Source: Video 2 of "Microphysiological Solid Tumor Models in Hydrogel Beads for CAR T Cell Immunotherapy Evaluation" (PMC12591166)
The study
The authors grow human tumor spheroids in soft PEGDA hydrogel beads, using PC3-PSCA prostate cancer cells, HT1080 hFAP fibrosarcoma cells, or mixtures, and use them to test UniCAR T cells directed by target modules (TMs) against PSCA, FAP or both.

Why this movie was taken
It belongs to the experiments on T cell behaviour around beads of mixed spheroids (PC3-PSCA to HT1080 hFAP, 10:1), precultured for 7 days before T cells were added. Single panel: a greyscale transmitted-light view with green fluorescence overlaid. UniCAR T cells carry EGFP and the paper's figures show T cells in green, but the movie has no colour key, so what green reports here is not certain. The TM condition is not given. The printed clock runs 00:00 to 08:00 over 17 frames, about one frame per 0:30; its units are not labelled, and hours:minutes fits the text best. Scale bar 100 µm.

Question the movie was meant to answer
Where are the T cells relative to the bead and its spheroids over time, and how do they behave there?

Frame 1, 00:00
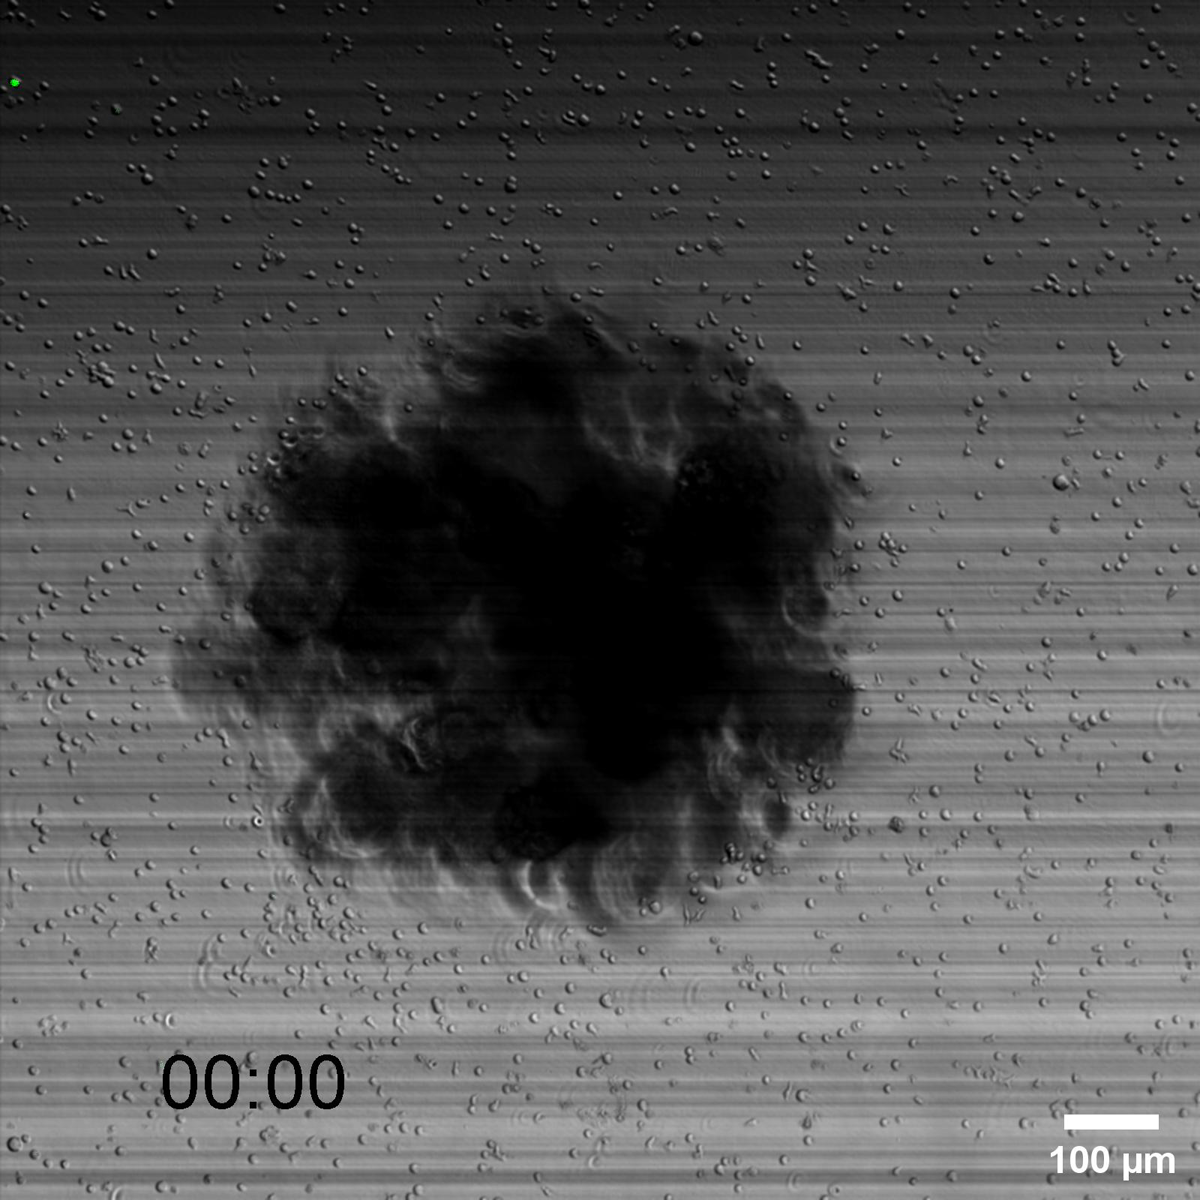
This is a small tumor model under immune attack, or about to be. Inside a soft PEGDA bead, prostate cancer cells (PC3-PSCA) and a minority of FAP-expressing fibrosarcoma cells have grown for seven days into packed spheroids, so thick that they block most of the transmitted light; rounded lobes crowd the bead's margin. UniCAR T cells do not recognize tumor antigen by themselves. In this system, a target module bridges the CAR to PSCA or FAP, and that contact triggers activation and killing. The movie asks whether T cells reach the bead, stay there, and approach the spheroids; which module is present, if any, is not stated.

At the start, hundreds of separate cells roughly 10 µm across, most likely the added T cells, lie all around the bead. Most are round, but some are elongated, a shape consistent with crawling, though one frame cannot show movement. Small groups already sit against the lower right margin, which could reflect adhesion or simply settling. Whether any are inside cannot be judged, because the spheroids are opaque.

Only one object, far from the bead, fluoresces. If the signal is EGFP, nearly all these cells are below detection; a sparse marker, such as a death dye, is also possible.

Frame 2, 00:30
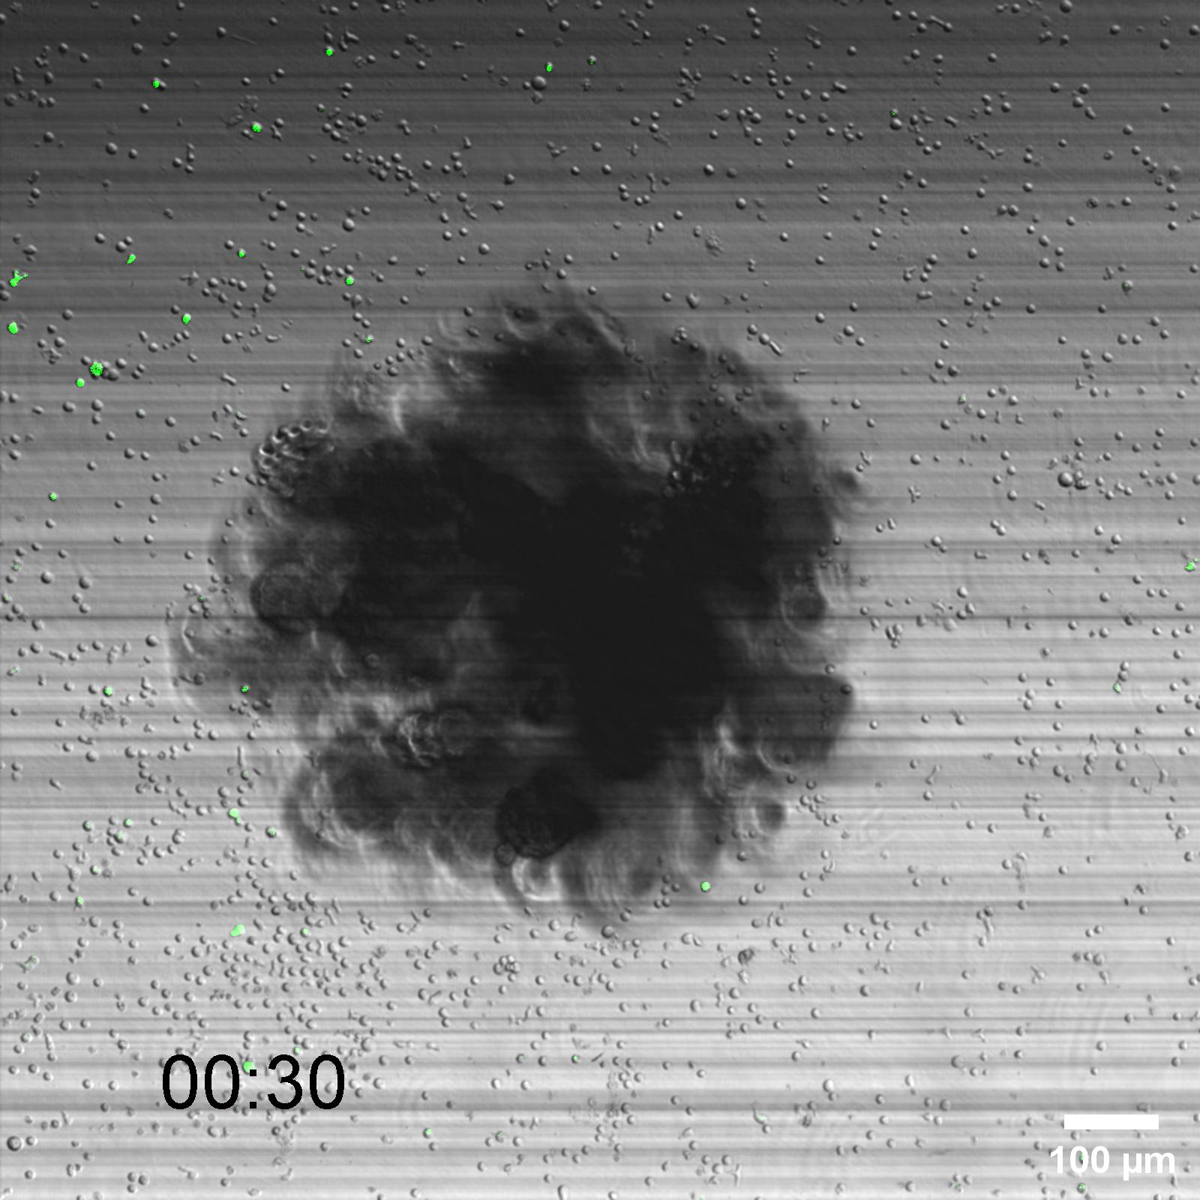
The suspected T cells are redistributing while the bead and its spheroids hold their position and outline. The pattern of surrounding cells is largely rearranged, and the small groups at the lower right margin have mostly broken up, so they were not stable attachments to tumor. Crawling could do this: T cells in other settings move several micrometres per minute, and half an hour is too long a gap to follow individuals. Settling or fluid drift could contribute. There is no clear net accumulation at the bead.

Fluorescent objects have risen from one to a few dozen, mostly free cells on the left side, with only a couple at the bead margin. Stably expressed EGFP would not normally switch on this fast in scattered cells. Uptake of a death dye by a few damaged cells would fit, but the overlay's brightness also changed, so improved detection of EGFP remains possible. Sharper cell outlines over the upper left lobe may likewise reflect focus or brightness rather than new arrivals.

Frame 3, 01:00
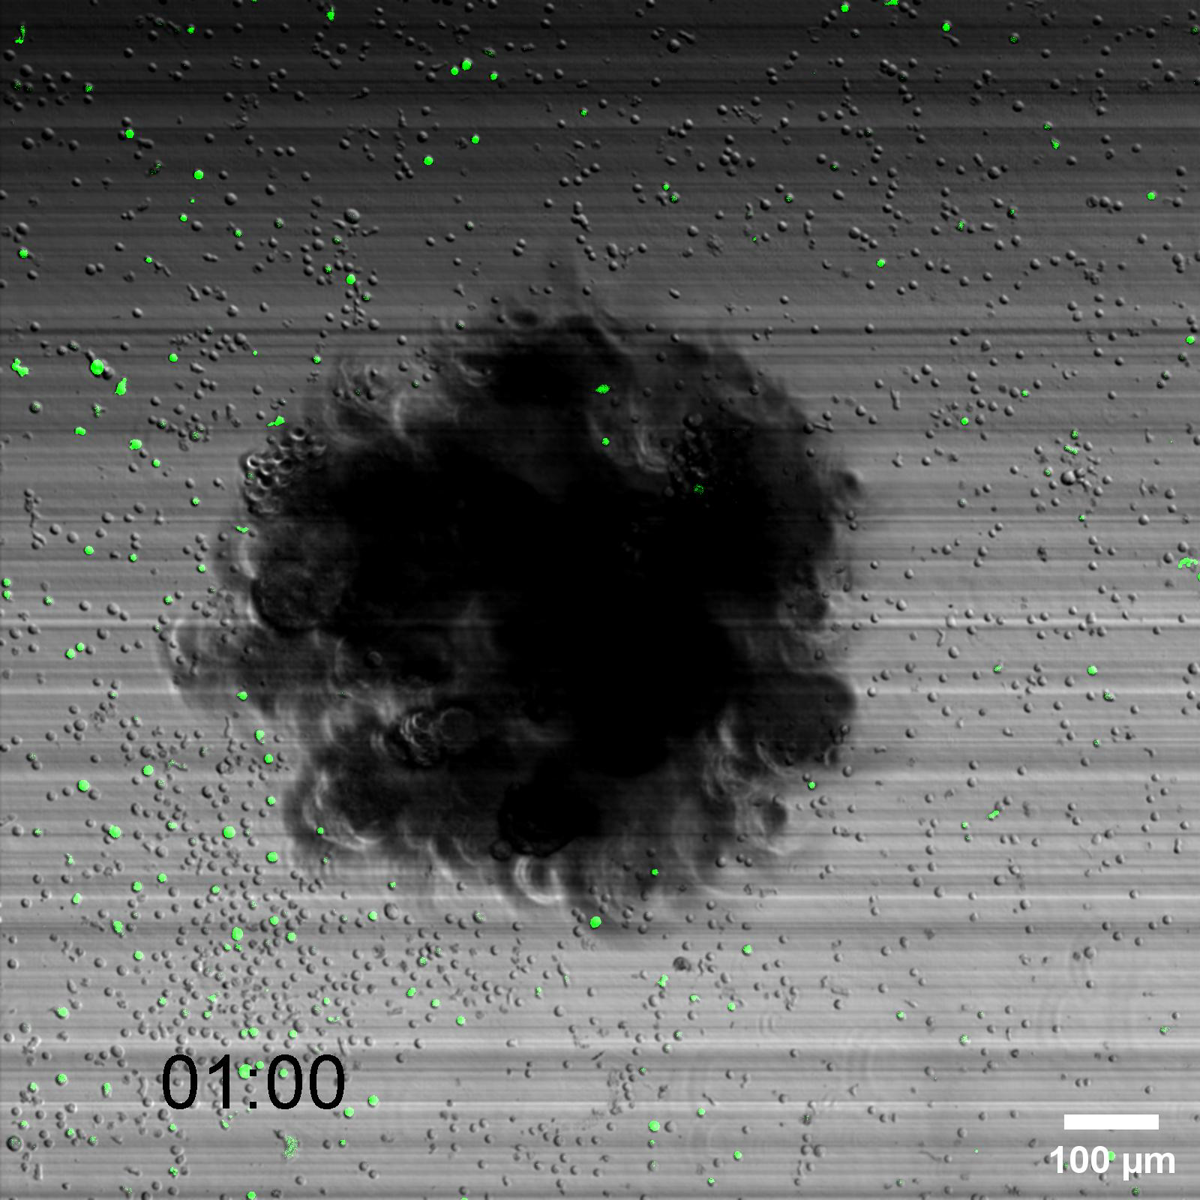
The fluorescent population is growing fast, and it is growing among the free cells rather than at the tumor. About 150 to 175 objects now glow, on all sides of the bead instead of mainly the left, yet they are still only about one in ten of the suspected T cells in focus. Cells in focus rose by roughly 15% over the same half hour, so settling adds to the count but cannot easily explain all of it. Typical brightness per object did not climb, so gradual dye uptake by each cell has no clear support. The ragged or granular objects among the round ones could be stressed or dying cells, and changing EGFP detection is not excluded. If the signal does report death, it is mostly not contact-dependent tumor killing.

The free cells have rearranged again, while a few fluorescent objects, such as the large one left of the bead, stayed in place. Bulk drift alone would not easily spare these, so crawling becomes more likely, unless they are stuck down.

Three fluorescent objects now overlie the upper spheroids, but whether they are on the bead or inside it is unclear. The bead keeps its outline, with no clear T cell accumulation at the margin.

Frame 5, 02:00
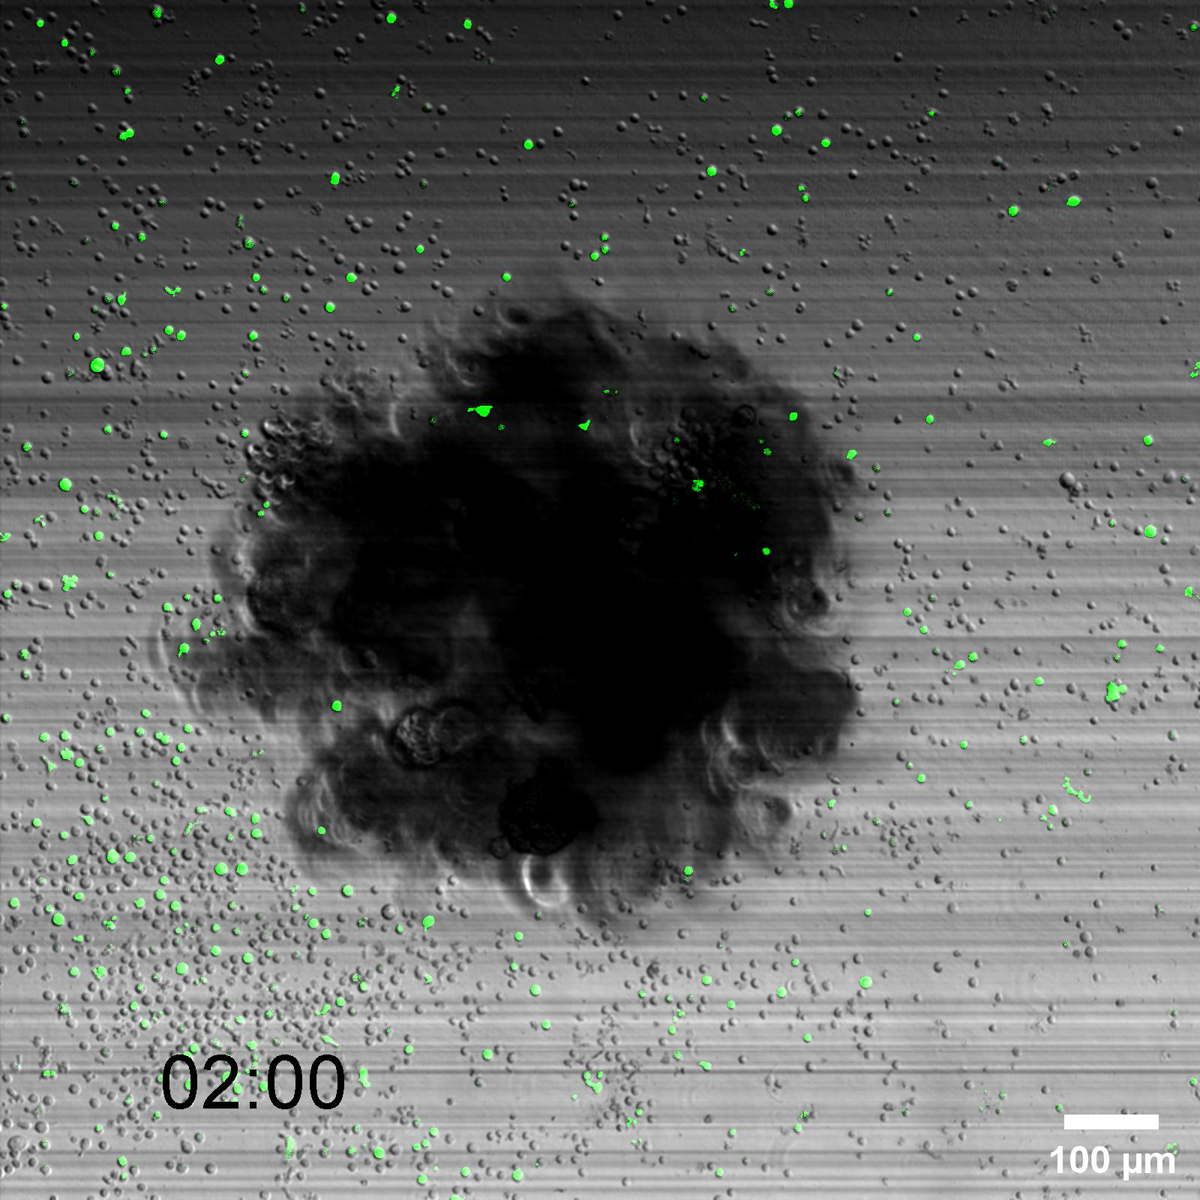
The clearest new behaviour is at the tumor: fluorescent objects over the upper spheroids have increased from three to roughly ten. Some look like motile cells. One bright, elongated cell seems to shift leftward in similar steps, about 65 µm per half hour or roughly 2 µm/min, if it is the same cell throughout. That pace suits crawling T cells, and a compact object on the right spheroid stayed put, so bulk drift is an unlikely cause. Dead cells do not crawl, so EGFP in T cells fits at least some of the signal. The round, immobile or ragged objects may still be dying cells or debris.

The right spheroid is changing too. A faint grainy glow has appeared beside the compact object, and a cluster of rounded bodies, some 20-25 µm across and so wider than the free cells, now stands out nearby. They could be tumor cells loosening at the surface, swollen dying cells, or cells coming into focus.

Among the free cells, fluorescence rises further, but most remain dark. Cells in focus have become more numerous both near and far from the bead, which fits settling better than attraction to the tumor. The bead keeps its overall outline. Whether the cells over it are on the surface or inside, and whether they touch tumor cells, remains unresolved.

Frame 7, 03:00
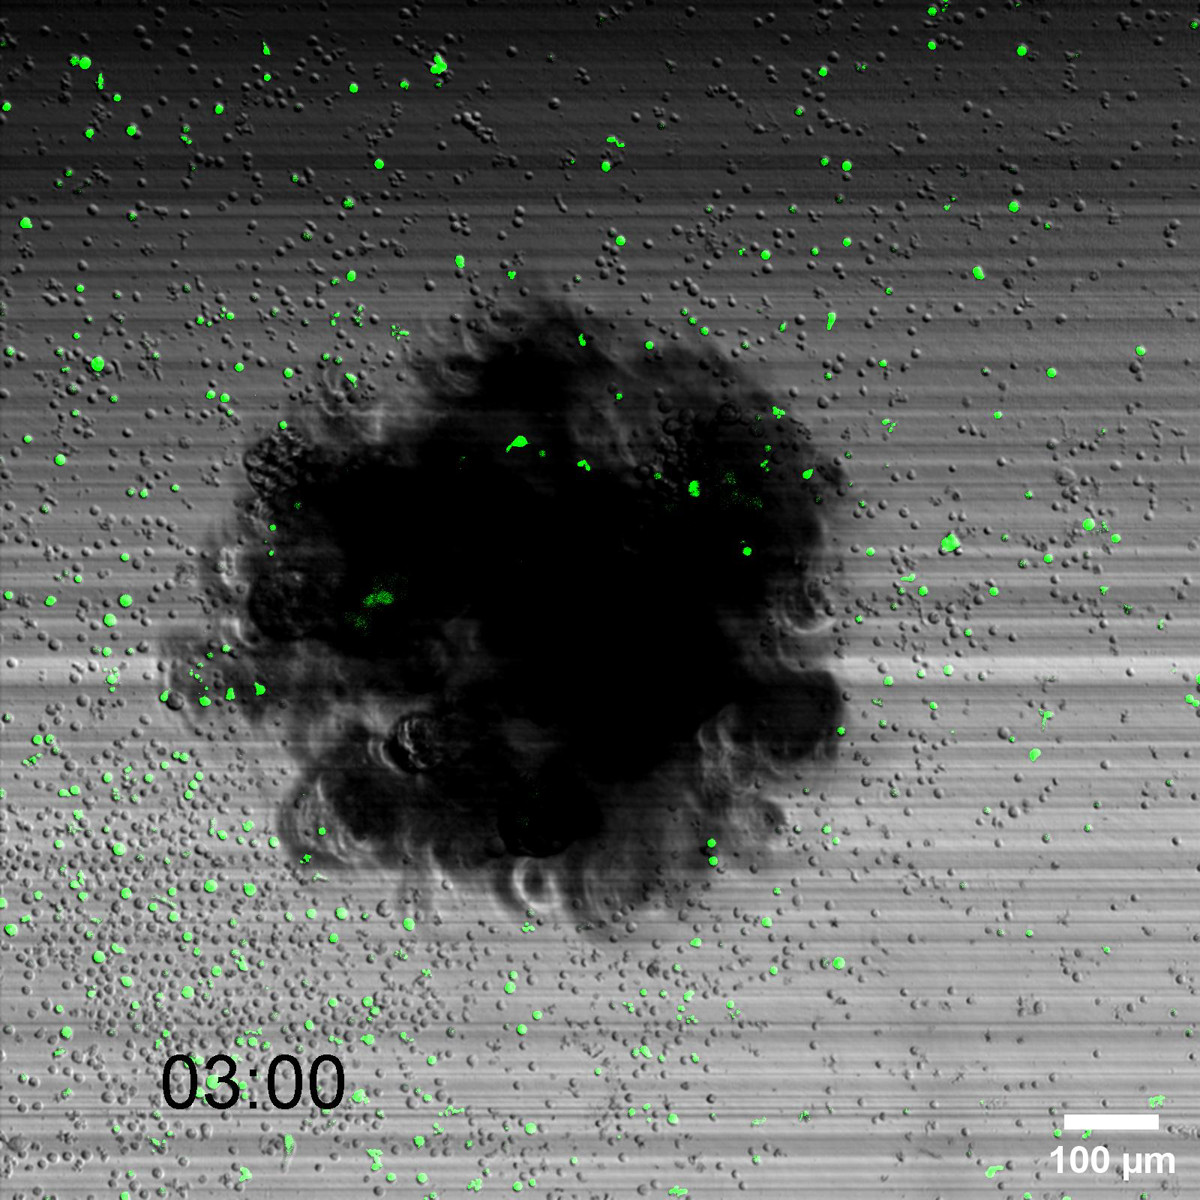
Fluorescent cells are still moving over the tumor, but not in a directed way. The bright elongated cell on the upper spheroids has turned back toward the bead center and slowed to roughly 25 µm net per half hour, if it is the same cell. The compact fluorescent object on the right spheroid hardly moved meanwhile, so shared drift is unlikely. Reversal with slowing fits T cells searching a surface, or pausing at contacts, and supports EGFP for this cell. Several fluorescent cells, some pointed or elongated, now also overlie the left lobe.

On the left spheroid, a cell-sized spot with a faint haze appeared at 02:30 and by 03:00 had become a grainy patch about 60 µm long, more than twice the area. The glow on the right spheroid has also spread. Light scattered from deeper T cells could cause such patches, as could dying tumor cells if the signal is a death marker.

Outside, a ragged clump seems to move about 100 µm or less per half hour, so fluid flow may carry some free material. Free cells in focus have increased by almost a fifth since 02:00, close to the bead and far from it alike, so settling probably continues. The bead's outline shows no clear breakdown.

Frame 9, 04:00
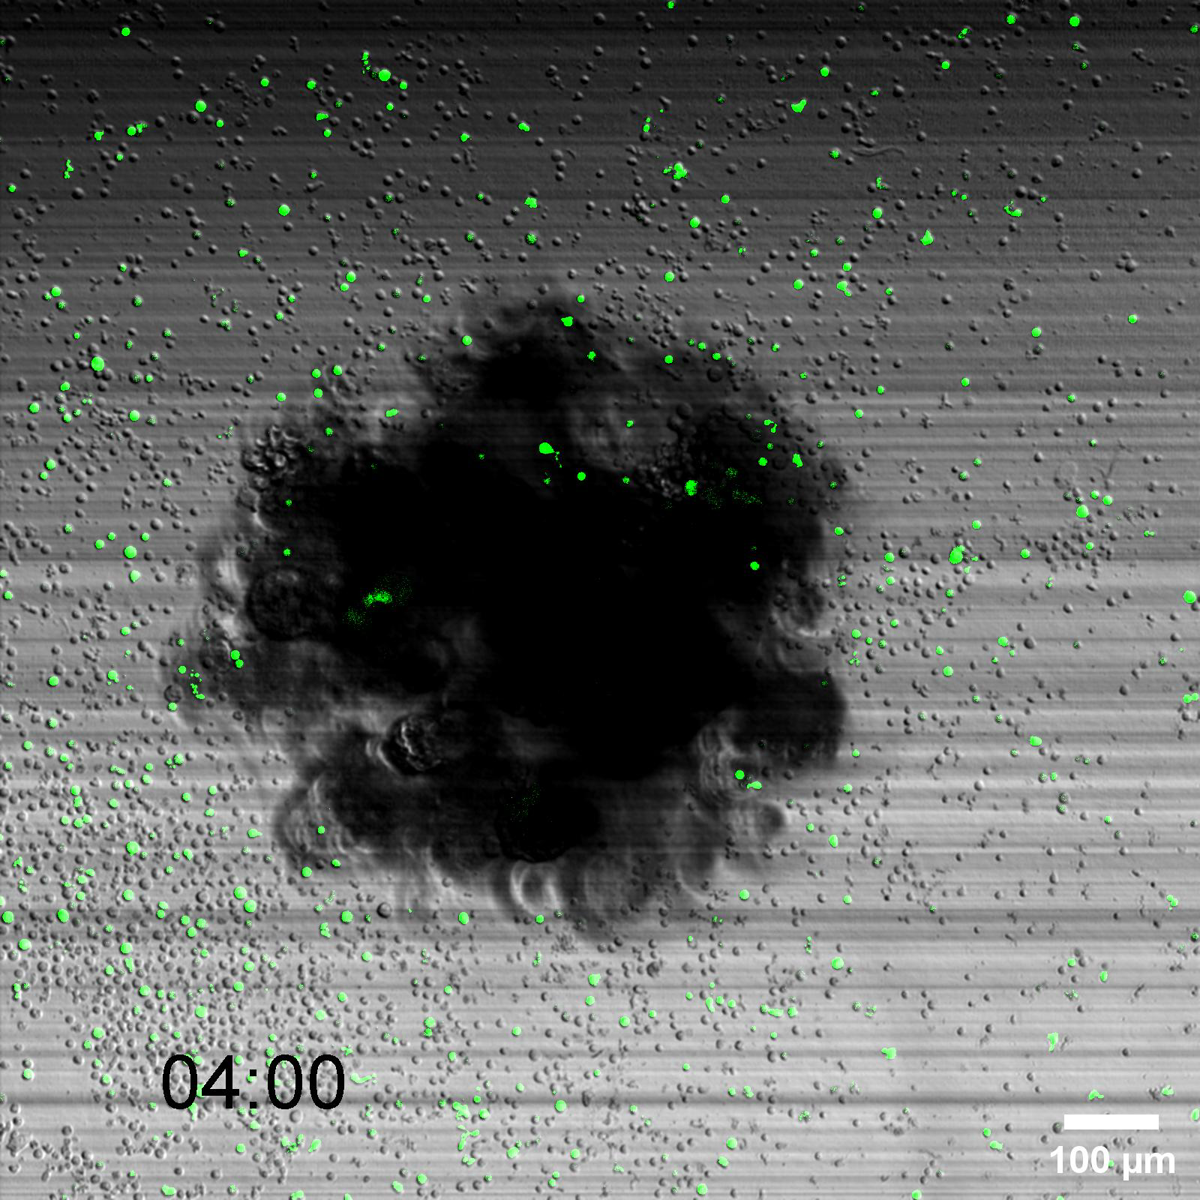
At least one fluorescent cell on the tumor has now gone from searching to nearly stopping. The bright elongated cell on the upper spheroids moved about 25 µm toward the bead center by 03:30, then only about 10 µm more, and it is now rounder, with small fluorescent pieces beside it. Migrating T cells arrest when they meet antigen-presenting cells (PMC7049817), so this could be a tumor contact. It could also be an antigen-independent pause, physical trapping or early death, and no contact is resolved. The compact object on the right spheroid has held its place throughout.

At the left margin, two fluorescent cells came together by 03:30 and are still pressed against each other at 04:00, close to a small spheroid. Nearby, another cell has given way to a string of small fluorescent beads, which looks like a cell breaking up. The glow on the left spheroid stays fixed, which fits a source held in or on the tumor better than passing cells.

Fluorescent objects outside are still increasing, but in step with all free cells in focus, so their share stays near one in five. That pattern fits more cells settling into view and gives little support to ongoing dye uptake. The bead keeps its outline.

